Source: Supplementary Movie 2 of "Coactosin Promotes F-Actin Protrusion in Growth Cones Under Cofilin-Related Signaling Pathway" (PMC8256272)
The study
The authors ask where coactosin, an actin-filament-binding protein of the ADF-H family, sits in neuronal growth cones and what it does there, using chick embryos, cultured chick oculomotor neurons and the cell line NG108-15.

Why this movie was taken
It is the control for a coactosin overexpression experiment. Live NG108-15 cells express EGFP alone together with mCherry-actin; only one channel is shown, in white, which the caption gives as mCherry-actin. Imaging is structured illumination microscopy (63x oil lens). Growth cones were induced by serum starvation. Single panel, 70 frames; the Methods give 70 frames over 700 s, so about 10 s per frame. No clock or scale bar is visible in the frames supplied. A point at the leading edge was tracked with MTrackJ; the blue mark is most likely that track, an overlay and not a fluorescent signal.

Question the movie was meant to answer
In a control growth cone, how do the area of the lamellipodia and the position of the leading edge behave over time?

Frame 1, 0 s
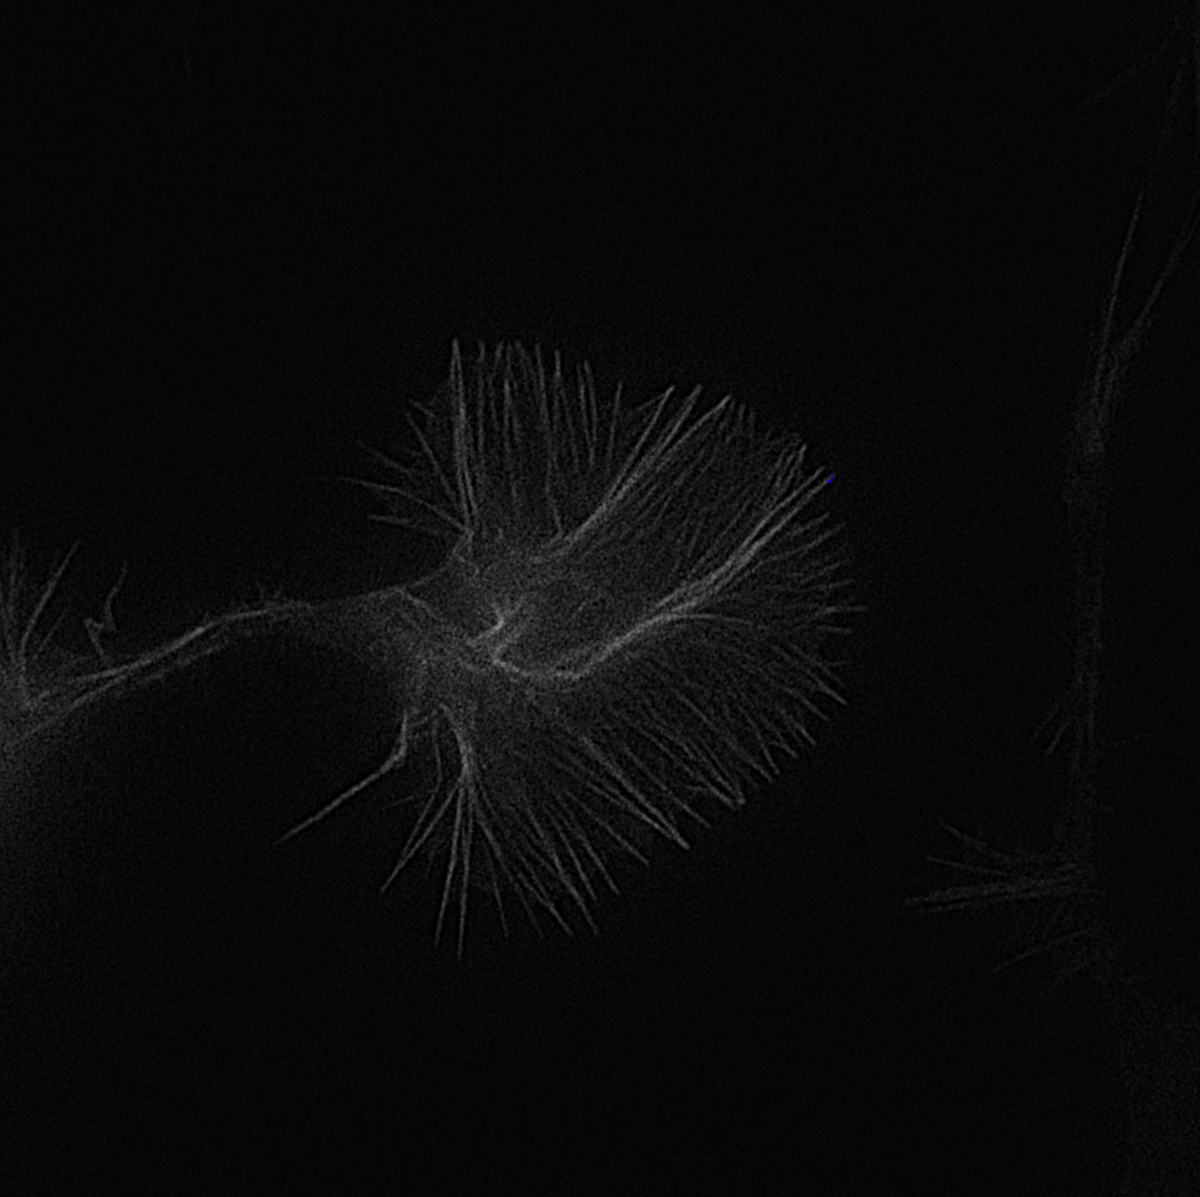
The growth cone at the tip of this NG108-15 neurite is broadly spread, with an actin cytoskeleton built for exploring. mCherry-actin marks a fan of radial bundles, the cores of filopodia and of ribs within the lamellipodium, with a fainter meshwork between them that is probably the branched network of the lamellipodial veil. Behind the fan, the neurite shaft joins a central region where microtubules and organelles normally gather, unlabelled here. Several bundles run far inward, and one thick, merged bundle curves into the centre; such bends often reflect myosin II pulling on and buckling actin, but one frame cannot show that force.

In growth cones generally, filaments add subunits at barbed ends facing the membrane, while the network flows rearward and is disassembled. The edge advances when assembly outpaces flow and retracts when it does not, with adhesion helping turn assembly into advance. Coactosin binds filaments and could shift that balance. This cell carries EGFP alone, so it sets the baseline for lamellipodial area and edge position; the tracked point lies at the distal tip of the thick bundle.

At the start, closely spaced bundles reach the margin around most of the fan, and filopodia project freely mainly near its neurite side. Whether the edge is advancing, holding or retracting cannot yet be judged.

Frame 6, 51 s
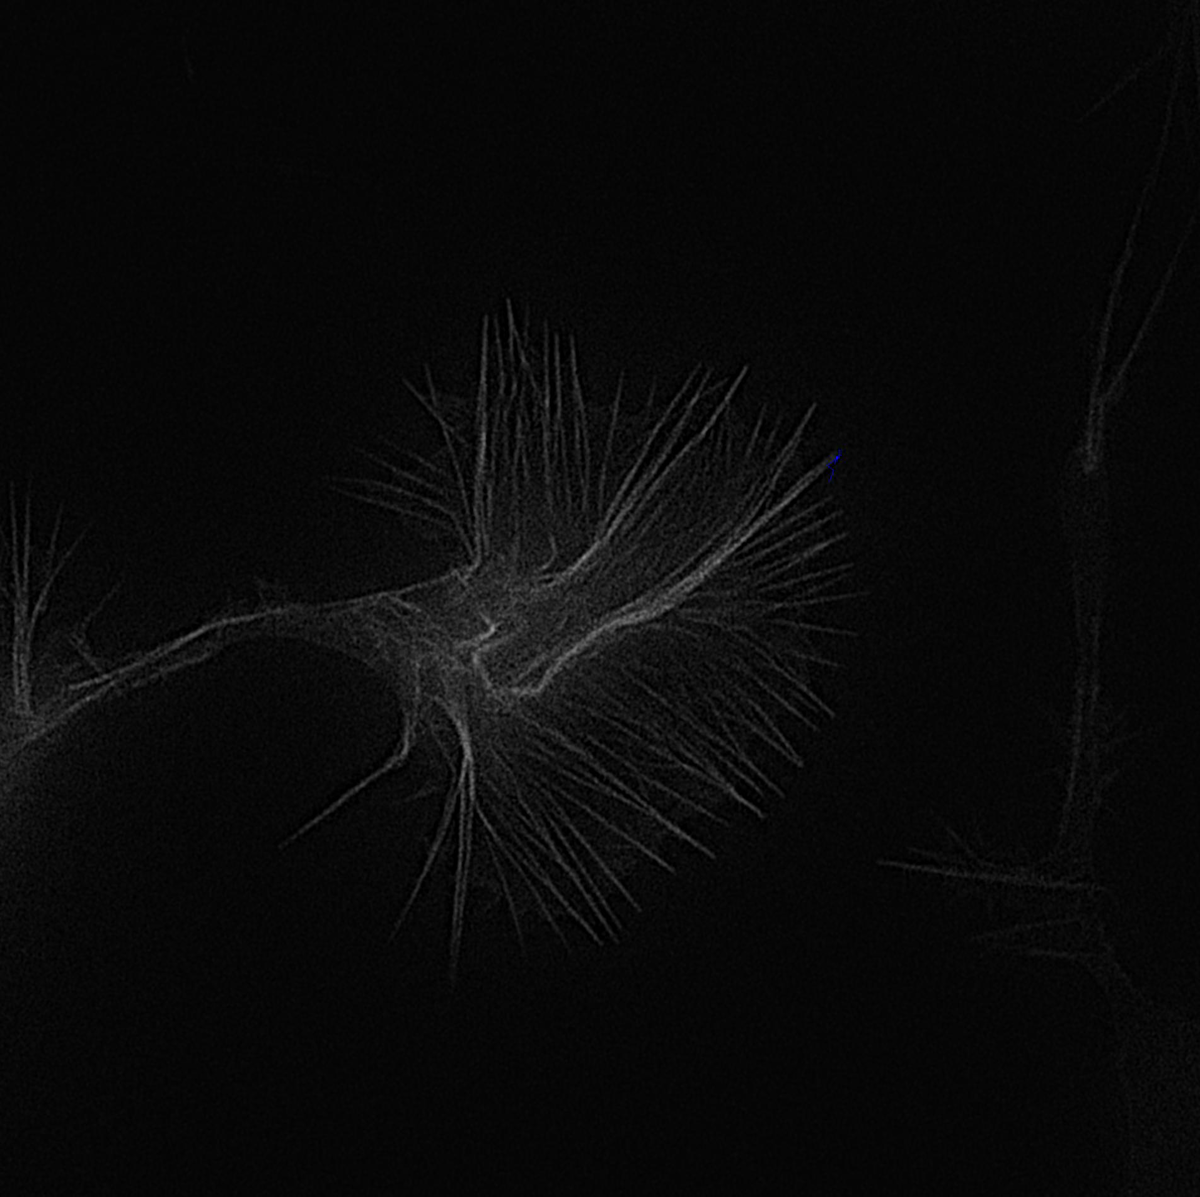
The growth cone is turning its margin more filopodial: actin assembly at bundle tips is outpacing rearward flow along much of the fan, while the veil between bundles lags. On the flank opposite the thick bundle and on the upper flank beside the neurite, the bundles lengthen gradually and now project as free spikes, some with only faint veil well behind their tips. Formin- or Ena/VASP-driven elongation is a likely cause, though neither is labelled. The most distal margin barely moves, and the tracked tip gains only a little ground with a sideways shift, so protrusion is local. Longer spikes therefore need not mean larger lamellipodial area.

Farther in, the thick bundle's smooth curve tightens into an angular bend, and a neighbouring bundle's inner end curls into a hook. This supports the earlier idea of inward transport with buckling, probably by retrograde flow and myosin II, but force remains unmeasured. Several bundles also sweep sideways, so they are not rigidly anchored.

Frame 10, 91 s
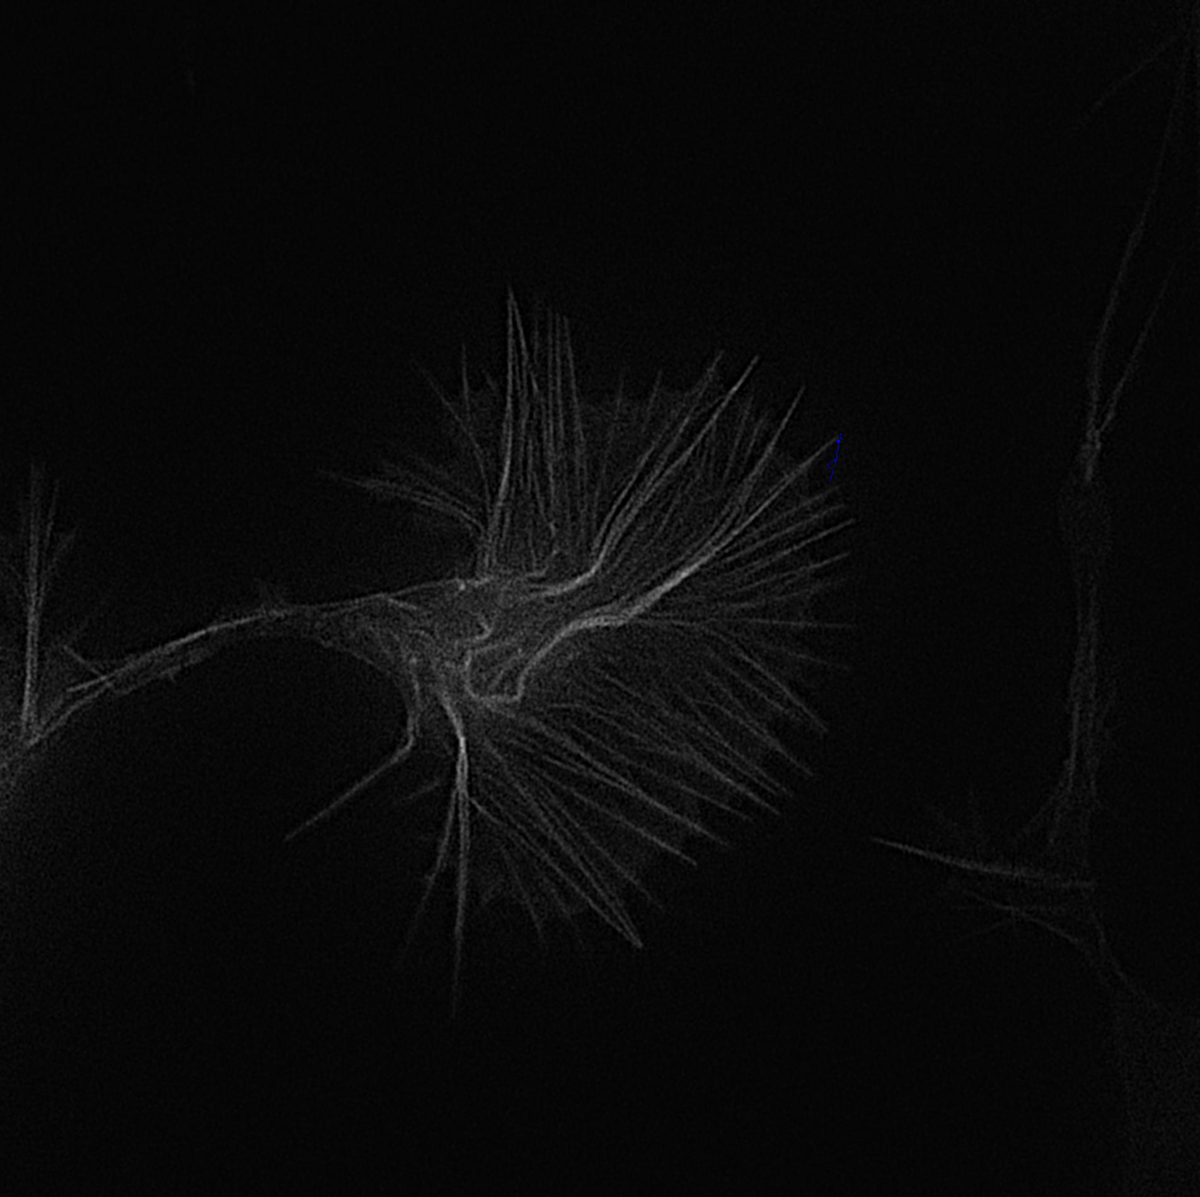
The growth cone is now filling in behind its spikes: the lamellipodial veil, which lagged at 51 s, catches up. Faint mCherry-actin meshwork now spans neighbouring bundles along the upper margin and the flank opposite the thick bundle, ending in scalloped edges between the tips, so lamellipodial area probably rises modestly. Branched, Arp2/3-driven assembly using the bundles as scaffolds would explain this, though Arp2/3 is unlabelled. The distal margin still gains little, and the tracked tip moves mainly sideways along it, so its path partly records bundle swinging rather than protrusion.

Bundles also sweep sideways and draw together. On the upper flank two long spikes converge, and on the opposite flank several tips gather into one stouter spike, consistent with crosslinking or zippering. One lower filopodium keeps lengthening while its neighbour fades.

Centrally, the thick bundle's bend squares into a sharp-cornered loop and the bundle above it kinks more tightly, strengthening the case for compression by continued inward transport.

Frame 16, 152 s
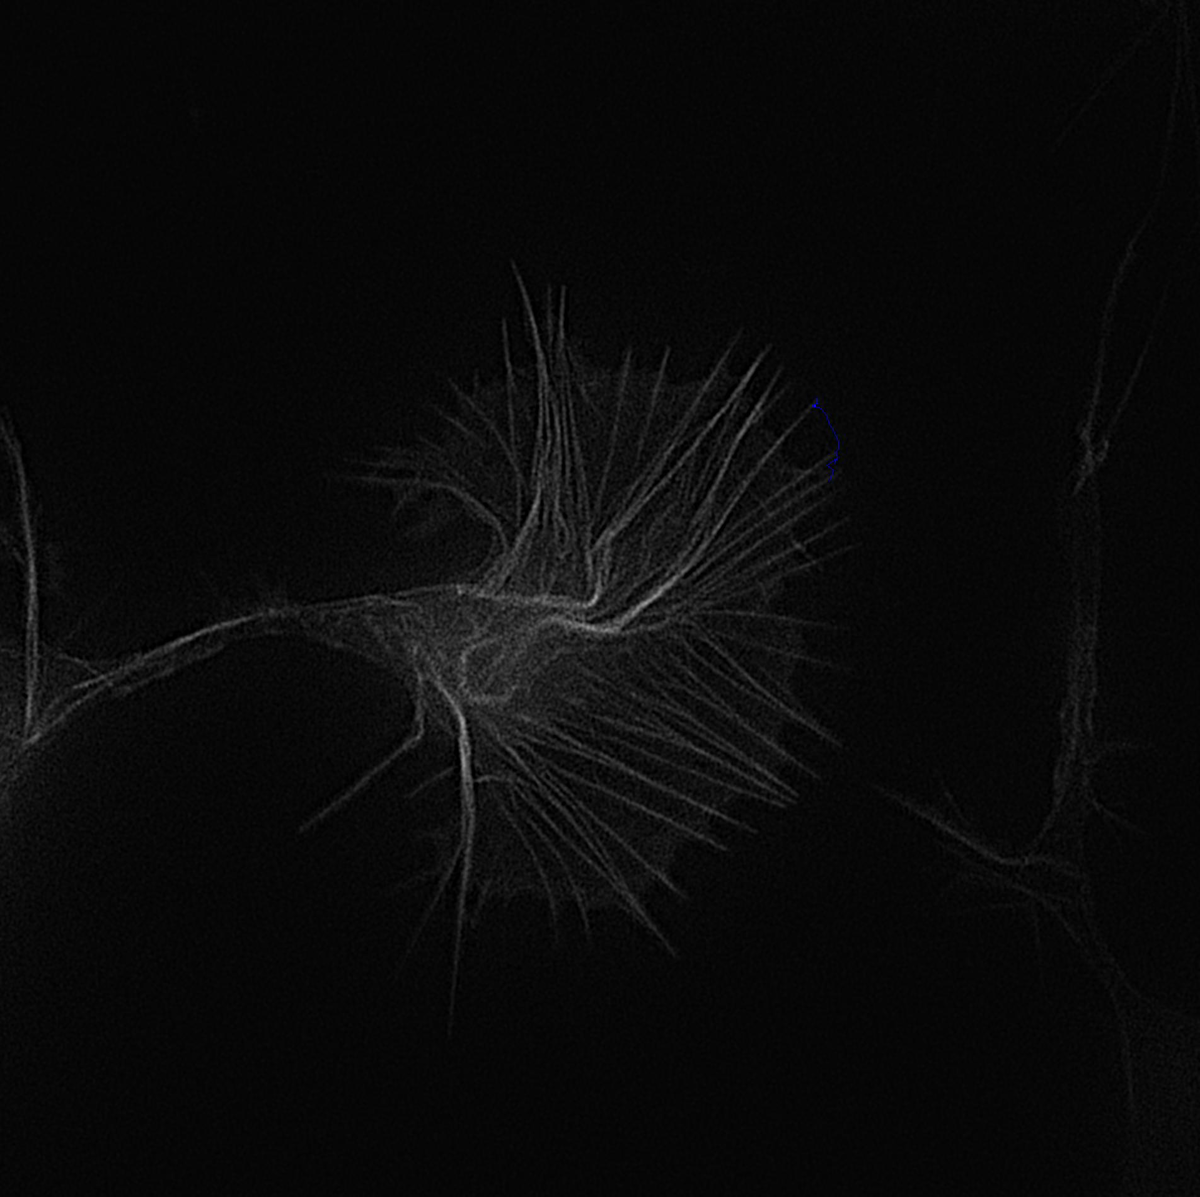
The growth cone loses actin at the connection between its thick bundle and the old central loop while the peripheral fan persists, as expected if assembly and disassembly are roughly balanced. The limb joining them drops to about half its contrast between 101 and 112 s. The rest of the sharp-cornered loop dims but can still be traced at 152 s. Severing and depolymerisation, perhaps by ADF/cofilin, would explain this, but the drop comes in the same step as a focus correction, so part of it could be optical. Meanwhile the inner ends of the upper bundles fold from a smooth curve into a sharp elbow, meeting a taut-looking actin cable along the neurite side of the centre. Buckling has therefore moved to a new site, consistent with continuing inward transport.

On the upper flank, neighbouring spikes draw into a tighter sheaf whose longest tips advance, and veil fills much of the space beside it. The distal margin begins to give ground, its veil withdrawing more clearly than its spike tips. The tracked bundle swings toward the upper flank, pulling away from its neighbours, and its tip gains little outward ground, so the track still reports mainly lateral motion. Any gain in lamellipodial area is local and modest.

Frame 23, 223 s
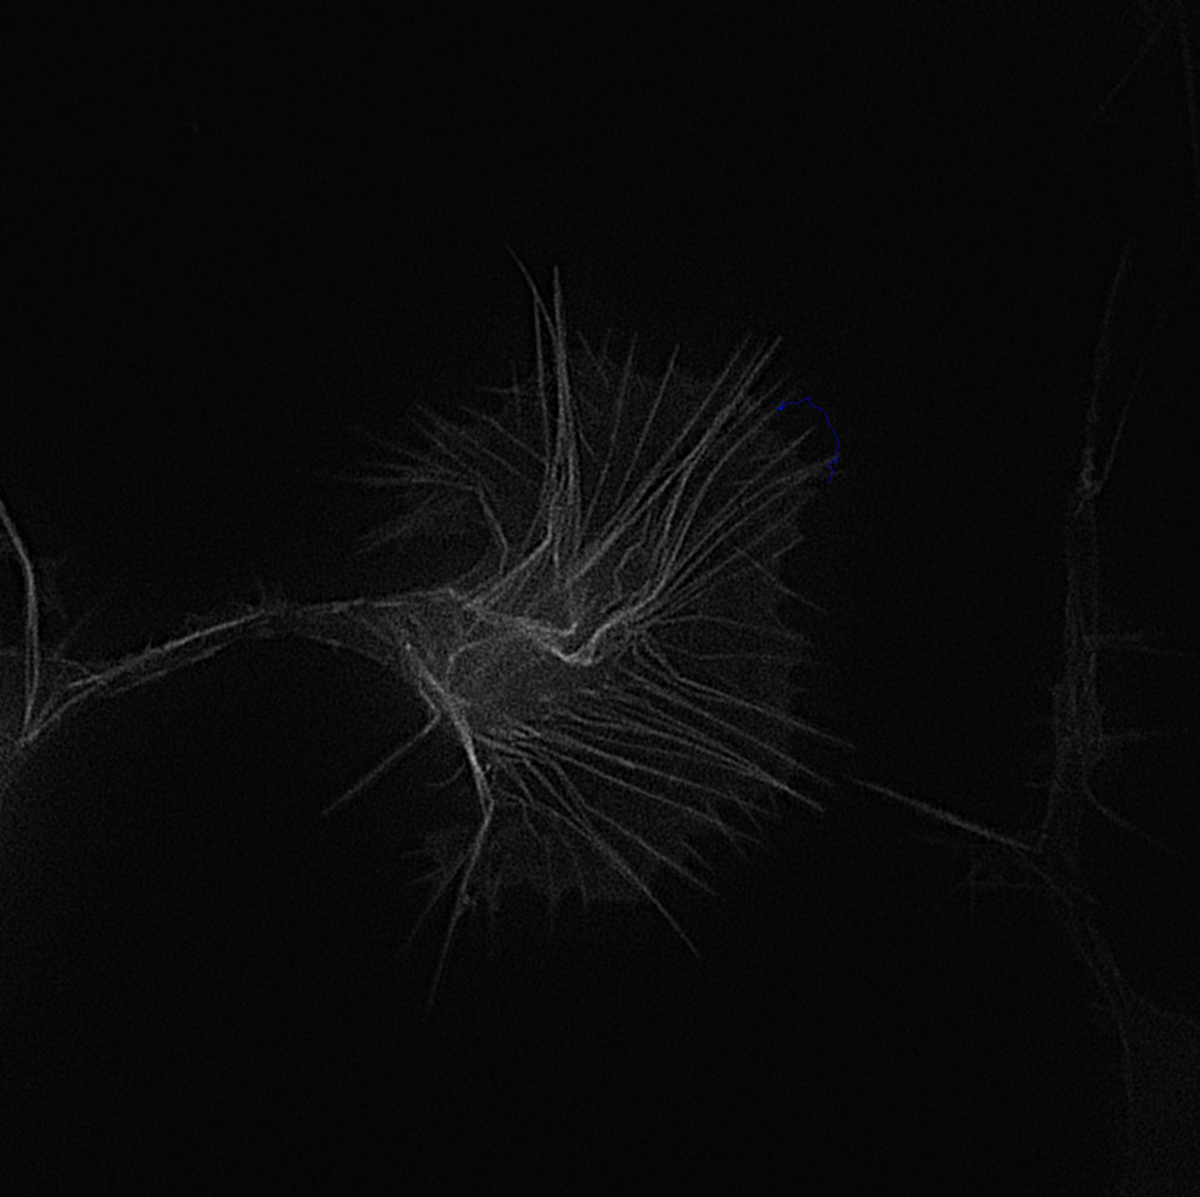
The growth cone is redistributing its margin: the distal face gives ground while the neighbouring flanks extend. Several distal bundles shorten toward a scalloped veil, so rearward flow and disassembly probably now exceed tip assembly there. Spikes on the flank opposite the upper sheaf sweep toward the distal side and lengthen. A long filopodium from a neighbouring cell's process, reaching toward this flank, comes almost tip to tip with one of them by 223 s. The tracked tip turns inward as its bundle swings toward its neighbours, its first clear backward displacement, but small and still largely lateral. Lamellipodial area probably changes little overall.

In the upper sheaf, several spikes draw into one tight, long spike, supporting crosslinking or zippering. Centrally, the sharp elbow moves inward and nearby inner bundle ends become wavy, as continued retrograde transport and compression would predict. The old loop's remnant fades further, consistent with disassembly. The stout bundle at the neurite side of the opposite flank changes from a smooth curve to an angular kink around 200 s, and a bundle on the upper flank's neurite side also bends into an elbow, so buckling is not confined to the centre.

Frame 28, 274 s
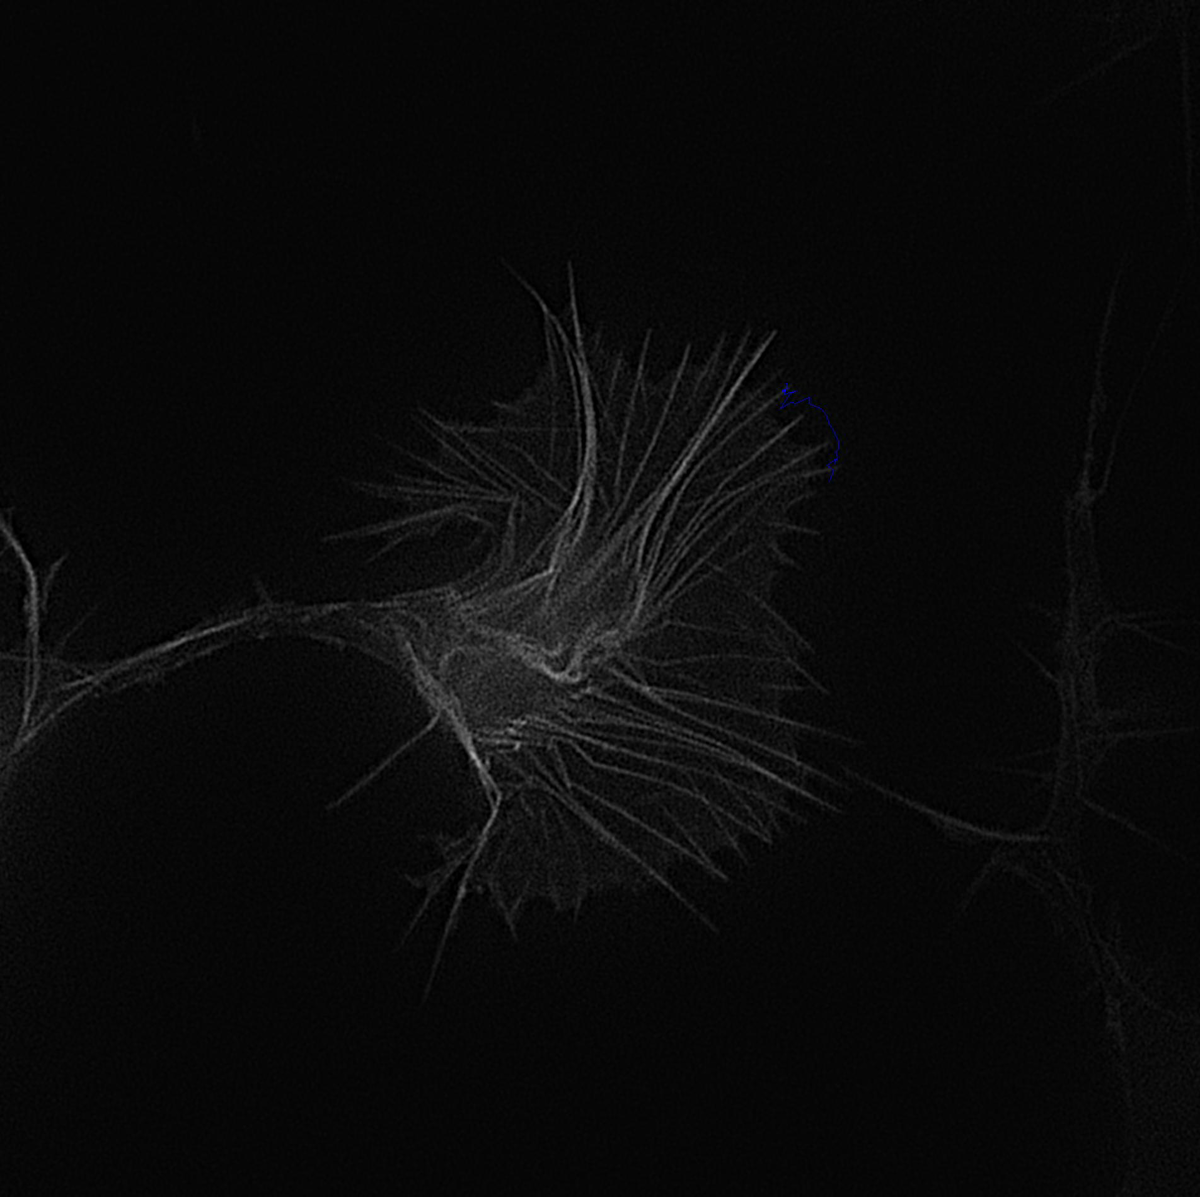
The growth cone keeps feeding actin inward while its edge trades ground locally, and one of its spikes meets a neighbouring cell. The neighbour's long filopodium comes end to end with a spike of the opposite flank by about 233 s, and the two stay aligned and overlap slightly at 274 s; overlap cannot prove adhesion.

On the upper flank, mCherry-actin meshwork fills out on the neurite side of the long sheaf, giving a clearer scalloped veil. Neurite-side spikes lengthen there too, one becoming a stout filopodium. The distal face slips back slightly, so area changes again partly offset. The tracked tip recovers outward by about 233 s, then holds: the inward turn at 223 s was a brief fluctuation.

The upper sheaf bows progressively toward the distal side while its tip stays nearly in place. Compression along it could do this, but so could sideways flow or pull from the surrounding network. Inner bundle ends fold further: the central elbow shifts slightly inward, the neurite-side elbow moves deeper into the fan, and from about 254 s short hooks appear at the roots of the opposite flank's bundles. Buckling by retrograde transport thus looks widespread, while loss of the thin wavy bundles suggests continuing disassembly.

